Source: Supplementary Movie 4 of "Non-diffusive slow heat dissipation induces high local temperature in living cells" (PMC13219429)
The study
The authors heat a small spot inside living cultured COS7 cells with a focused infrared laser (1480 nm, focus about 1.3 µm wide) and map temperature by fast fluorescence lifetime imaging, to study how heat moves within a cell.

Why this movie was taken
It is one of a set of three with different heating durations (500 ms, 1 s and 5 s); here the laser is on for 1 s. The cell was microinjected with a fluorescent polymeric thermometer, whose lifetime gets longer as temperature rises. Single panel: colour shows lifetime in ns, from dark blue (about 5, also the background) to dark red (nearly 9); warmer colours mean longer lifetime. Pixels are coarse and noisy because few photons are collected per frame; the methods say recordings repeated on the same cell were averaged, aligned to the moment the laser stopped. The printed clock runs from 0 to 6.713 s over 50 frames, about 0.14 s apart. Laser on and off times and the heated spot are not marked; no scale bar.

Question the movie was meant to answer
How does the lifetime signal across the cell change over space and time with 1 s of local heating?

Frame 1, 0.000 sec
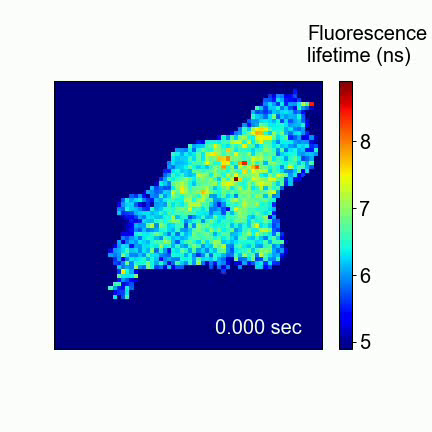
A single living COS7 cell, a flat fibroblast-like monkey kidney line, lies spread on its substrate with a broad body, thin margins and a narrow process at one end. The injected thermometer reaches nearly all of it. Polymers of this type are known to expel water as they warm, which lengthens the lifetime of their water-sensitive fluorophore (PMC4333297). The 1480 nm laser will be absorbed mainly by water, making a small heat source inside the cell. In plain water, heat crosses ten micrometres in roughly a millisecond, so a steady gradient is expected while the laser is on, but a build-up or recovery lasting over several frames would need explaining.

The cell looks unheated, probably at its pre-laser baseline, since no compact hot spot with a graded halo stands out. Lifetimes run around 6 to 7 ns through the body, with scattered patches above 7 ns in the half toward the broad lobe, and fall to about 5.5 to 6 ns at the thin edges and in a small central patch. This unevenness may reflect temperature, but local crowding, polymer interactions or weak signal at thin edges could also produce it. Single extreme pixels cannot be interpreted from one frame. Change from this baseline will therefore be more informative than absolute lifetime.

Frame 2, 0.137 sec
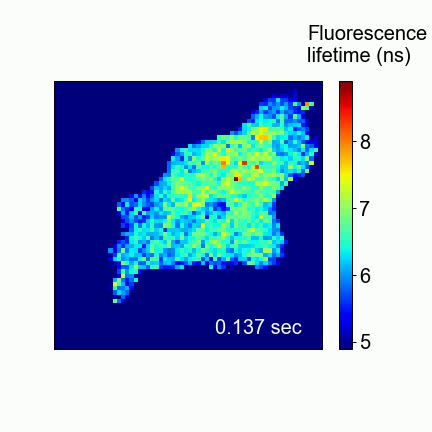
The cell still appears to be at its unheated baseline: no region has warmed as a compact spot with a graded halo, and the body remains around 6 to 7 ns. The changes at the thin margins and narrow process are no larger than flicker, as expected where little thermometer, and so few photons, is available.

What repeats is more informative. The longer-lifetime patch at the base of the broad lobe and the short-lifetime central patch both persist. So do several isolated pixels above 8 ns in the body. Recurring in the same places, they are unlikely to be random photon noise, and may be small polymer clusters or fixed detector pixels. Without a sustained source, temperature differences this small in extent should fade within milliseconds in water, so the stable mosaic more likely reflects how local crowding or binding affects the polymer, although steady internal heat sources cannot be excluded from lifetime alone.

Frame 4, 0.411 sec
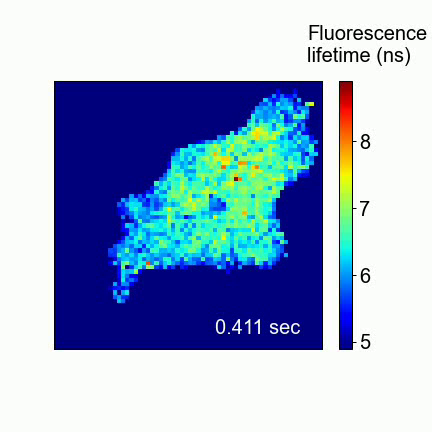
The cell still shows no sustained warming: no compact spot with a graded halo has formed, and most of the body stays at 6 to 7 ns. In the body beside the short-lifetime central patch, the thermometer briefly reads nearer 7.5 ns over a small area, then returns towards its earlier values by 0.411 s. A rise that small and short-lived is best treated as flicker. Any real heating will have to exceed it and persist over neighbouring pixels.

The short-lifetime central patch and the longer-lifetime base of the broad lobe are still in place, which strengthens the view that they reflect local environment, perhaps an organelle or a region that partly excludes the polymer. Among the isolated long-lifetime pixels, one holds near 9 ns while its neighbours waver around 8 ns. Such tiny, stationary points probably are not heat sources, but polymer clusters and detector artefacts cannot be told apart here.

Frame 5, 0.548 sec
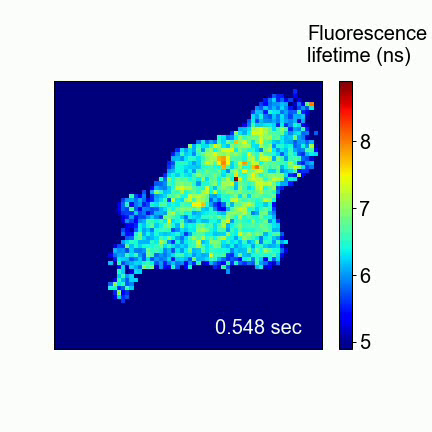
The cell still shows no heating response: the thermometer reads 6 to 7 ns through most of the body, and no rise spreads outward from a point. Beside the short-lifetime central patch, a few neighbouring pixels again reach about 7.5 ns, close to where an earlier brief rise faded. Because it recurs, this spot probably has a slightly longer baseline lifetime that crosses in and out of view with photon noise. The start of heating cannot be excluded from one frame, but real heating should grow and hold here.

Two isolated long-lifetime pixels, one near the base of the narrow process and one in the body beyond the central patch, have dropped back to their surroundings, so not all such points are fixed features. The pixel near 9 ns persists even though its neighbour fell from about 8 ns to body level. Heat could hardly stay confined to one pixel like that, so a polymer cluster or detector artefact remains more likely.

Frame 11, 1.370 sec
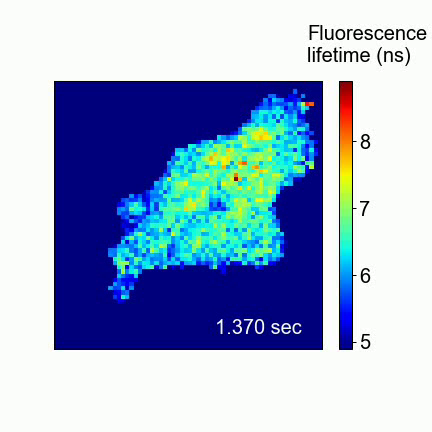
The cell still shows no response to heating through 1.370 s. The thermometer reads mostly 6 to 7 ns across the body, and no rise grows, holds and spreads from a point. At the base of the broad lobe, a few pixels reach about 8 ns at 0.685 s, then waver between roughly 7.5 and 8 ns without recruiting the surrounding cytoplasm, so this is flicker on an already long-lifetime patch.

The small area beside the short-lifetime central patch also hovers near 7.5 ns without building. That removes the possibility, left open earlier, that heating was starting there, and supports a slightly longer local baseline. The pixel near 9 ns is unchanged.

The mosaic has now lasted over a second, far longer than unsustained heat at this scale should survive in water, so local polymer environment remains its likeliest cause. The 1 s laser exposure probably still lies ahead, and this run gives a reference for it.

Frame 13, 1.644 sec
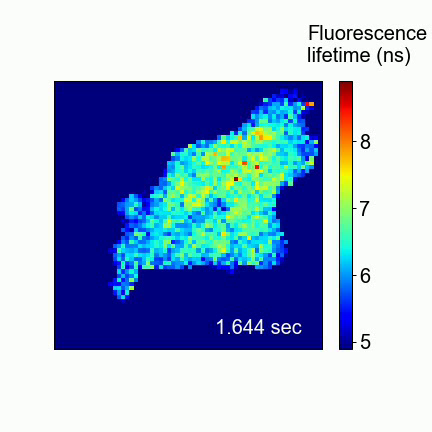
The cell remains at its unheated baseline through 1.644 s: the body stays mostly at 6 to 7 ns, with no rise that grows, holds and spreads from a point. Beside the short-lifetime central patch, on the side away from the narrow process, a few pixels approach 8 ns at 1.507 s but are back near 7 ns by 1.644 s. Heating that continued there should not vanish so quickly, so this is probably photon noise.

The central patch blurs and then reappears, and the base of the broad lobe stays near 7.5 to 8 ns, consistent with a persistent difference in the polymer's local environment. One isolated pixel in the upper body climbs from about 8 to 8.5 ns or more, but its neighbours stay near 7 ns. Heat conducted through watery cytoplasm would warm them too, so a polymer cluster or measurement artefact is likelier than the laser focus.

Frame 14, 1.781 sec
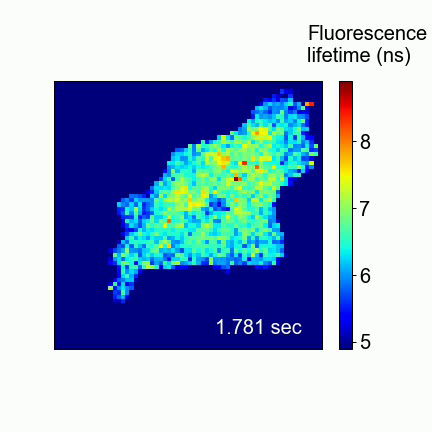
The cell has probably begun to warm, so the laser has likely come on during this frame. In the body between the short-lifetime central patch and the narrow process, a small area rises by about 0.4 ns above its earlier average, and the cytoplasm around it by about 0.1 ns, falling to nothing at the far end of the cell. The change is easy to miss by eye because single points flicker as much, but averaged over the area it is several times larger than any earlier fluctuation, and it has the ordering expected of heat conducted outward from a source. The step is small either because only the end of this frame was heated or because warming builds slowly; the next frames should separate these.

The isolated upper-body pixel that had risen to about 8.5 ns is back near 8.2 ns with no matching change around it, so it is not the heat source. A new single pixel near 8 ns on the narrow-process side is just as isolated and is probably noise. The central patch and the base of the broad lobe are unchanged, so the baseline mosaic persists beneath the first warming.

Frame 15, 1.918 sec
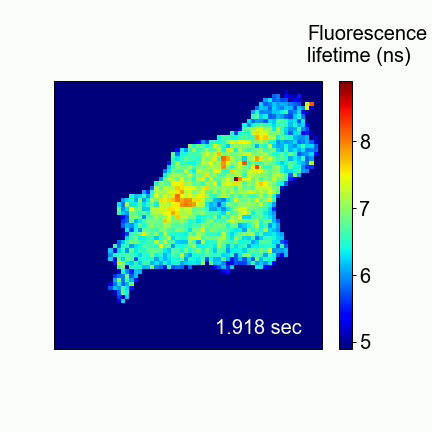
The cell is now clearly warming at the laser focus. In the body between the short-lifetime central patch and the narrow process, the thermometer reads up to about 8 ns over a cluster of adjoining pixels, with a surround near 7.5 ns that grades into cytoplasm at about 7 ns. Averaged over the core, lifetime has risen about 1.2 ns above baseline, most of it within this one frame. This is the first obvious peak with a halo, as expected if water absorbs the infrared light, heat conducts outward and warmed polymer sheds water, and it grows from the spot where the rise began at 1.781 s.

The nearby small side lobe and margin also rise, from about 6 to 6.5 ns, while the far broad lobe gains less than 0.1 ns, so warming weakens with distance. The isolated long-lifetime pixels lie where the cytoplasm itself has gained only 0.1 to 0.2 ns, too little to tell yet whether they respond to heat. Heat in water should approach its local profile within milliseconds, so a continued climb over coming frames would be informative.

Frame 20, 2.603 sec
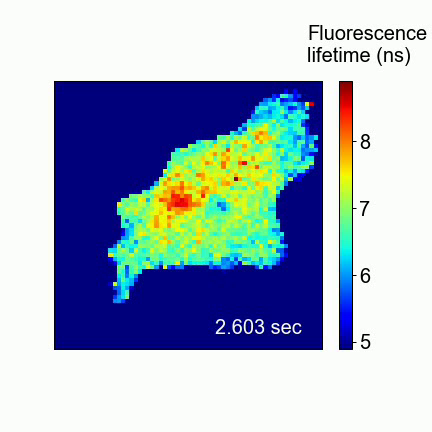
The cell keeps warming from the focus, and the warming now reaches its far end. The thermometer at the core climbs from about 7.9 ns at 2.055 s to about 8.4 ns, with single points above 8.5 ns, and its rise slows after 2.329 s. The surrounding body goes from about 6.5-7 to 7-7.5 ns by 2.603 s, and even the far broad lobe stands 0.2 to 0.25 ns above baseline. The peak stays in place and its halo remains graded, so heat is probably flowing outward from a laser that is still on. The spread is not symmetrical: the small side lobe gains about 1 ns, but cytoplasm at similar distance on the opposite side only about 0.5, perhaps because the cell's thickness, the polymer's sensitivity or the beam differs between the two sides.

The rise has two parts. At the core, nearly two thirds of it was present at 1.918 s, but the rest takes several hundred milliseconds, and in distant cytoplasm the slow part dominates. That is far longer than conduction across a few micrometres of water should need. Slow heat transfer through crowded cytoplasm could explain it, as could gradual warming of the medium and glass or slow rearrangement of the polymer. Isolated gel particles of a related polymer collapse in under a microsecond (PMC11029799), but connected films can have a phase lasting seconds (PMC9059119).

The short-lifetime central patch lengthens too, from about 5.9 to 6.3 ns, and so shrinks, yet remains shorter than its surroundings. It therefore warms with its neighbours while keeping a local offset.

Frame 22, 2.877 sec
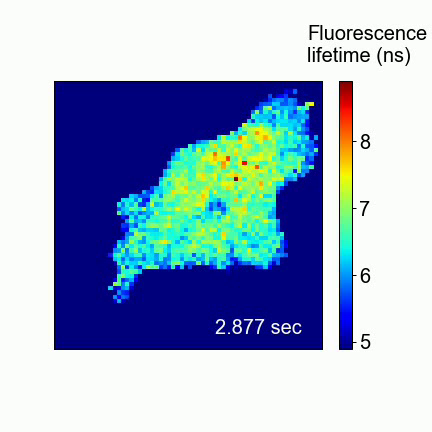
The cell has lost most of its local heating, almost certainly because the laser switched off. The thermometer still averages about 8.2 to 8.4 ns at the focus, with points above 8.5 ns, at 2.740 s, but only about 6.8 ns by 2.877 s, with no compact peak. That is about 1 s after the rise first appeared, matching the exposure.

The halo drains less completely than the core. The focus keeps less than a fifth of its rise, but the middle of the body keeps over two fifths and the far cytoplasm about half, so what remains is a shallow, cell-wide warmth of about 0.2 ns rather than a hot spot. The small side lobe falls to about 6.2 ns. Most of the core's fall fits within one frame, which makes slow polymer release or a large local heat store unlikely for the main component. The core falls faster than it rose. Because every pulse lasts 1 s and recordings are aligned to its end, misaligned onsets could blur the rise by about a frame at most, so they do not explain this. A lifetime that responds more steeply at higher temperature would make the core look slow to warm and quick to cool, and is one possibility.

The central patch regains most of its size, as expected if it had been warmed along with its surroundings. The isolated pixel near 9 ns is unmoved, but it sits at the top of the lifetime scale and could not show a rise.

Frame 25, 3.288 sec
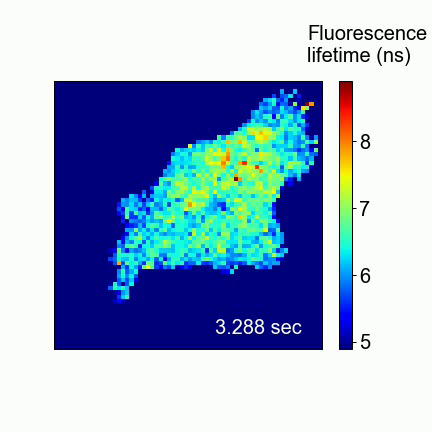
The cell keeps cooling after the laser, but now only slightly. Averaged over the whole cell, the thermometer sits about 0.11 ns above its pre-laser level at 3.014 s and about 0.07 ns above it at 3.288 s, and the far broad lobe and small side lobe settle near 6 ns. The remaining warmth is spread across the cell rather than confined to the focus, which has already returned to within about 0.1 ns of baseline, as if a broad, shallow reservoir is draining. Probable causes are medium and glass returning to ambient, slow heat release from the cytoplasm, or slow rehydration of the polymer; lifetime alone cannot separate them. Some laser-on time in the 2.877 s frame could raise that frame, but not those that follow.

Beside the former focus, toward the central patch, a loose cluster near 7.3 to 7.7 ns remains, with no steady decline or graded halo. It occupies cytoplasm that was already this long-lived before heating, so it is probably baseline rather than trapped heat. The central patch is also back to its earlier size.

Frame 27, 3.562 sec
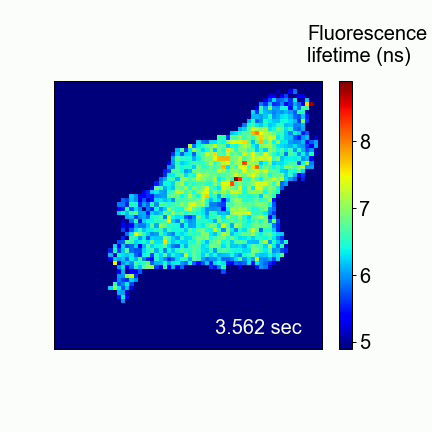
The cell is still cooling slowly. The change is too small to see in any one place, but averaged over the whole cell the thermometer remains about 0.05 ns above its pre-laser level at 3.562 s, down from about 0.07 ns at 3.288 s and several times the frame-to-frame variation. The residue is spread through the body and is clearest in the middle distance from the focus, not at the focus itself. About 0.7 s after the laser stopped, this is hundreds of times longer than heat should take to cross the cell in plain water. Slow heat release from the cytoplasm, warm medium and glass, and slow polymer rehydration all remain possible.

Beside the former focus, the loose cluster near 7.3 to 7.7 ns shifts among neighbouring pixels without fading. Trapped heat should keep draining, so this supports a longer local baseline there. The short-lifetime central patch and the base of the broad lobe have also outlasted the heating, which suggests that warming left no obvious lasting change in the polymer's surroundings.

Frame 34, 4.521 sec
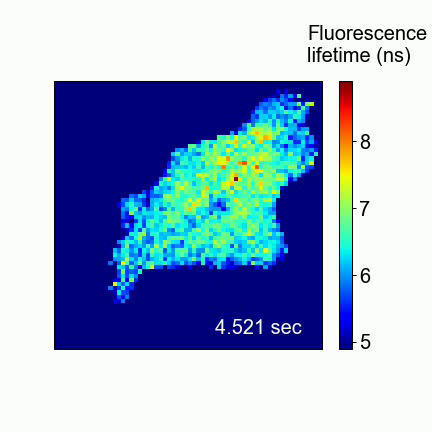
The cell completes its slow cooling in this interval. Averaged over the whole cell, the thermometer is still about 0.04 to 0.05 ns above its pre-laser level at 3.699 to 3.836 s, then stays within about 0.02 to 0.03 ns of it from 3.973 s to 4.521 s. The broad tail therefore lasted about 1 s after the laser stopped, fading with a time constant of roughly 0.7 s. The body reads about 6 to 7 ns and the far broad lobe about 6 ns, as before heating, and any heat still held in cytoplasm, medium or glass is too small to see here.

Beside the former focus, the loose cluster near 7.3 to 7.7 ns shifts in outline but neither shrinks steadily nor drains outward, further favouring a local baseline over trapped heat. A few upper-body pixels rise to about 8.3 ns at 3.699 s and fall back, probably photon noise. The cell keeps its spread outline, with no visible retraction, so at this coarse resolution the heating caused no obvious damage.

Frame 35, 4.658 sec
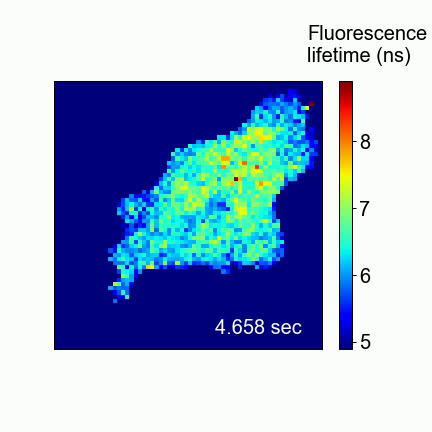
The cell remains at rest near its unheated baseline, about 1.8 to 1.9 s after the laser stopped. The thermometer still reads around 6 to 7 ns through most of the body and about 6 ns in the far broad lobe, so no further cooling can be seen.

Beside the former focus, the loose cluster reads nearer 7.2 to 7.5 ns with fewer high pixels, but a dip this small in one frame is within its earlier flicker and does not reveal stored heat draining away; the focus itself reads about 6.6 ns, as it did before the pulse. Across the short-lifetime central patch, on the side away from the narrow process, a few adjoining pixels reach about 7.5 ns. They lie close to the brief rise at 1.507 s, so that area may have a slightly longer baseline rather than pure photon noise. A single pixel near 9 ns at the broad lobe's thin edge is probably a poor fit to few photons.

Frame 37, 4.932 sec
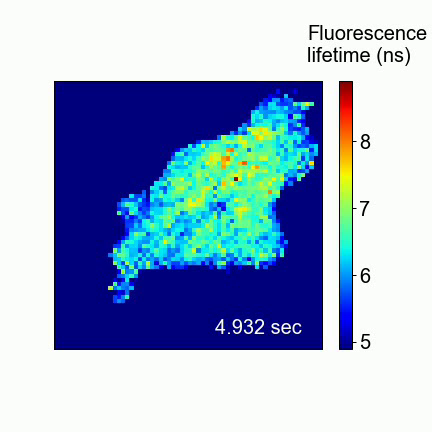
The cell remains at rest near its unheated baseline, now about 2.1 to 2.2 s after the laser stopped, and the thermometer shows no further net cooling through the body or far broad lobe. Beside the former focus, the loose cluster changes outline but is back near 7.5 ns in places at 4.932 s, so its slight dip at 4.658 s was not the start of a slow release of heat.

Across the short-lifetime central patch, the small area on the side away from the narrow process still holds pixels near 7.5 ns. That strengthens the suggestion of a slightly longer local baseline there, perhaps set by crowding or binding of the polymer. A few adjoining upper-body pixels waver around 8 ns without warming their surroundings. The broad-lobe edge pixel holds near 9 ns at 4.795 s, then falls to about 7 to 7.5 ns, still most consistent with an unreliable low-photon reading.

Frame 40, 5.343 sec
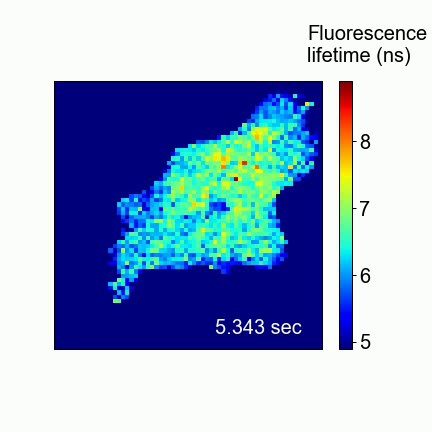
The cell stays at rest near its unheated baseline, now about 2.5 s after the laser stopped. The thermometer reads 6 to 7 ns through most of the body and about 6 ns in the far broad lobe, with no net drift. Beside the former focus, the loose cluster spreads and thins between frames but still includes pixels near 7.5 ns, so nothing there is draining like stored heat.

Across the short-lifetime central patch, the small area on the side away from the narrow process averages about 6.8 ns throughout, a little under its usual 6.9, with only single pixels nearer 7.5 ns by 5.343 s. It is still longer-lived than the body around it, but by only a few tenths of a nanosecond, so its comings and goings are mostly noise on a small offset. The central patch itself appears as a more continuous area near 5.5 ns, within its earlier range, which fits a lasting difference in the polymer's surroundings, perhaps an organelle that partly excludes it.

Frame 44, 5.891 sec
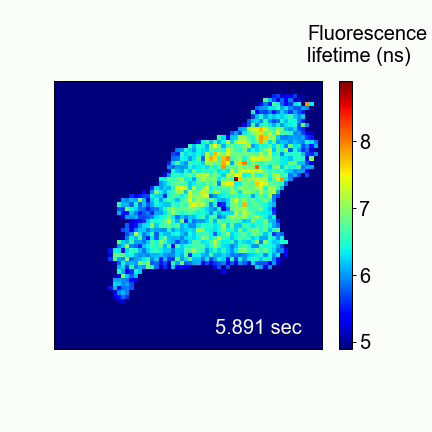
The cell stays at rest near its unheated baseline about 3 s after the laser stopped, with the thermometer still reading about 6 to 7 ns through most of the body and mostly near 6 ns in the far broad lobe. Beside the former focus, the loose cluster looks more compact near 7.5 ns by 5.754 to 5.891 s, but its average, about 7 ns, has not changed. The shape is probably a chance arrangement of noise on a longer local baseline; the lack of any steady decline is the better evidence against stored heat.

In the upper body, a few adjoining pixels approach 8 ns at 5.891 s without warming the cytoplasm around them, as they have before. The darkest part of the short-lifetime central patch narrows to a few pixels in the same frame, but its average is unchanged. This is smaller than the shrinkage during the laser pulse, which lasted through every heated frame and came with a rise of about 0.4 ns, so that change still counts as local warming.

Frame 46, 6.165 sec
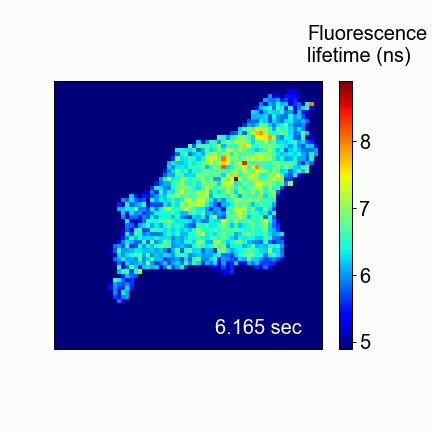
The cell stays at rest near its unheated baseline, about 3.3 s after the laser stopped. The thermometer reads mostly 6 to 7 ns through the body and about 6 ns in the far broad lobe, with no net drift. Beside the former focus, the cluster scatters around a few pixels near 7.5 ns at 6.028 s and reads about 7.2 to 7.5 ns by 6.165 s, with its average unchanged. It behaves like a fixed local offset seen through photon noise.

The short-lifetime central patch broadens again, also within its usual variation. One of the recurring upper-body pixels jumps from about 8.2 to 8.5 ns and falls back to about 8 ns, without its neighbours following. Heat should couple them, so a polymer cluster or measurement artefact remains likelier.

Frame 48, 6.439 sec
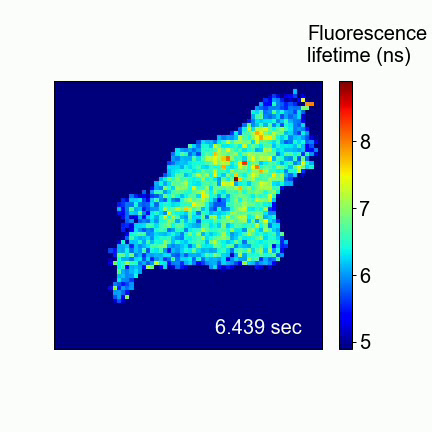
The cell stays at rest near its unheated baseline about 3.6 s after the laser stopped. The thermometer reads mostly 6 to 7 ns through the body and about 6 ns in the far broad lobe, with no net drift. Beside the former focus, one or two pixels reach nearly 8 ns at 6.302 s, but they form no graded halo, the average around them does not change, and they fall back to about 7.2 to 7.5 ns by 6.439 s. Leftover heat could not climb again without a source, so this is probably photon noise on a slightly longer local baseline. The focus itself is no longer-lived than before the pulse.

Beside it, parts of the short-lifetime central patch dip to about 5.2 ns in that same frame, then recover to about 5.5 to 5.8 ns. Its average hardly moves, so this too is noise and says nothing about temperature. The patch itself persists, which still fits a lasting difference in the polymer's surroundings.

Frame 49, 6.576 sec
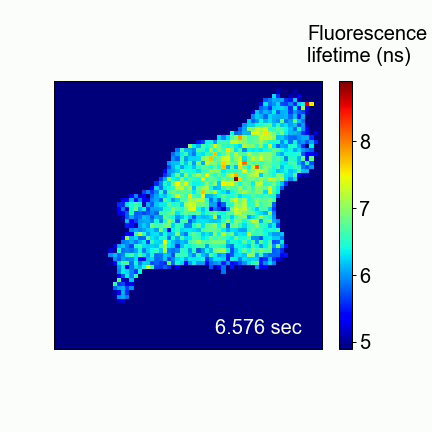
The cell stays at rest near its unheated baseline about 3.7 s after the laser stopped, with the thermometer still reading mostly 6 to 7 ns through the body and about 6 ns in the far broad lobe. Beside the former focus, a small cluster holds near 7.3 to 7.5 ns, and the area across the short-lifetime central patch reads much the same. Neither was the heating peak, and both averaged the same before the pulse, so the match needs no trapped heat and fits local differences in polymer crowding or binding, although a residue below the flicker cannot be excluded.

The central patch again contains pixels near 5.2 to 5.5 ns, within its usual variation. One recurring upper-body pixel wavers between about 8 and 8.3 ns as before. During the pulse, most of these isolated points lengthened by about as much as the cytoplasm around them and then returned, so they probably contain working thermometer with a longer local lifetime rather than dead detector pixels. The point near 9 ns sits at the top of the lifetime scale and cannot be judged.

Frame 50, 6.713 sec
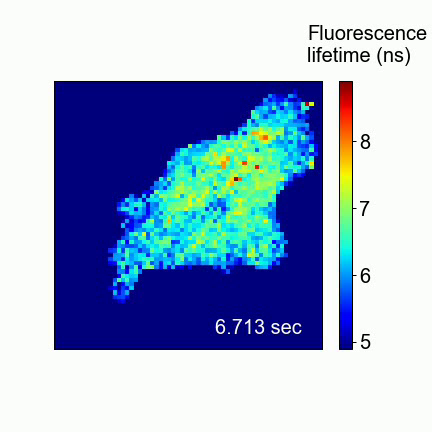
The cell ends the recording at rest near its unheated baseline, about 3.8 s after the laser stopped. The thermometer still reads mostly 6 to 7 ns through the body and about 6 ns in the far broad lobe. Beside the former focus, the cluster loosens to about 7.2 to 7.5 ns without a central peak. The base of the broad lobe gains a few pixels near 8 ns, but it reached similar values before heating, so this is probably flicker on an already long-lifetime patch.

Across the movie, the cell therefore shows a local, graded and, within the noise, fully reversible response: a climb over several hundred milliseconds, a mostly one-frame fall at the focus, and a weak, cell-wide tail that took about 1 s to disappear. The tail could reflect heat leaving cytoplasm, medium or glass, or slow polymer rehydration, and this movie alone cannot choose between them. The mosaic survived heating almost unchanged and probably reflects polymer environment, though steady local heat sources remain possible.

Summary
The COS7 cell carries an injected polymer thermometer. Such polymers are known to shed water when warmed, lengthening their lifetime (PMC4333297). Water absorbs the 1480 nm light, so the focus acts as a heat source. Until 1.644 s the cell rested at baseline, with about 6 to 7 ns through most of the body, about 6 ns in the thin lobes and a stable mosaic of local differences. Warming began at 1.781 s and was obvious at 1.918 s, as a peak near 8 ns with a graded halo between the short-lifetime central patch and the narrow process. The core averaged about 8.4 ns by 2.603 s, nearly 1.9 ns above baseline, its rise slowing with time, while the surrounding body reached 7 to 7.5 ns. Between 2.740 and 2.877 s the peak collapsed, almost certainly at laser-off. A weak, cell-wide excess of about 0.2 ns then faded over about 1 s, and the cell was within noise of baseline from about 3.97 s to 6.713 s, keeping its spread outline.

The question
One second of heating produced a stationary peak that weakened with distance but reached the whole cell: about 1.9 ns at the core, about 1 ns in the nearby side lobe and 0.2 to 0.25 ns in the far broad lobe. The response had a fast and a slow part. At the core, nearly two thirds of the rise came by the second warmed frame and over four fifths of the fall within one frame. In the far cytoplasm the slow part was about half of both rise and fall. The tail had a time constant of about 0.7 s. The movie answers this partly: spread and reversal are clear, but kinetics faster than 0.14 s are unresolved. The laser times are inferred from the signal. Lifetime alone cannot separate slow heat transfer from polymer kinetics or warming of medium and glass.

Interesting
1. The slow component is real but unexplained. It is not a product of averaging misaligned onsets: each pulse lasts a fixed 1 s, and in the companion 5 s movie the signal keeps creeping up until the laser stops. Across the three movies the tail lengthens with heating time, about 0.5, 0.7 and 1.0 s after 0.5, 1 and 5 s, though these are different cells. Heat accumulating in cytoplasm, medium or glass would do this. So might slow polymer rearrangement: isolated gel particles of a related polymer collapse in under a microsecond (PMC11029799), but connected gel films can have a phase lasting seconds (PMC9059119). The same pulses on polymer in buffer on glass would test this.

2. Near the core the signal fell faster than it rose, but in the far cytoplasm rise and fall were close to mirror images. One guess is that lifetime responds more steeply at higher temperature, which would distort only the large changes. Converting lifetime to temperature with an in-cell calibration would show whether the asymmetry survives.

3. Heating was lopsided: cytoplasm toward the narrow process and side lobe gained about twice as much as cytoplasm equally far on the opposite side. The companion 0.5 s and 5 s movies lean the same way in differently shaped cells, though less strongly, which suggests that the optics contribute, with cell thickness or polymer sensitivity possibly adding. Rotating the sample under the beam would test this.

4. The mosaic survived heating. The central patch (about 5.9 ns) warmed by 0.4 ns and returned, and the longer-lived patches beside the focus did likewise; the focus itself was ordinary cytoplasm before and after. Local polymer environment is the likeliest cause, but a related thermometer is reported to be little affected by pH, ionic strength and viscosity, and steady differences in these polymers have been read as real temperature differences, including a warmer nucleus (PMC4333297). Organelle markers, photon-count maps and a temperature-insensitive control polymer would help.

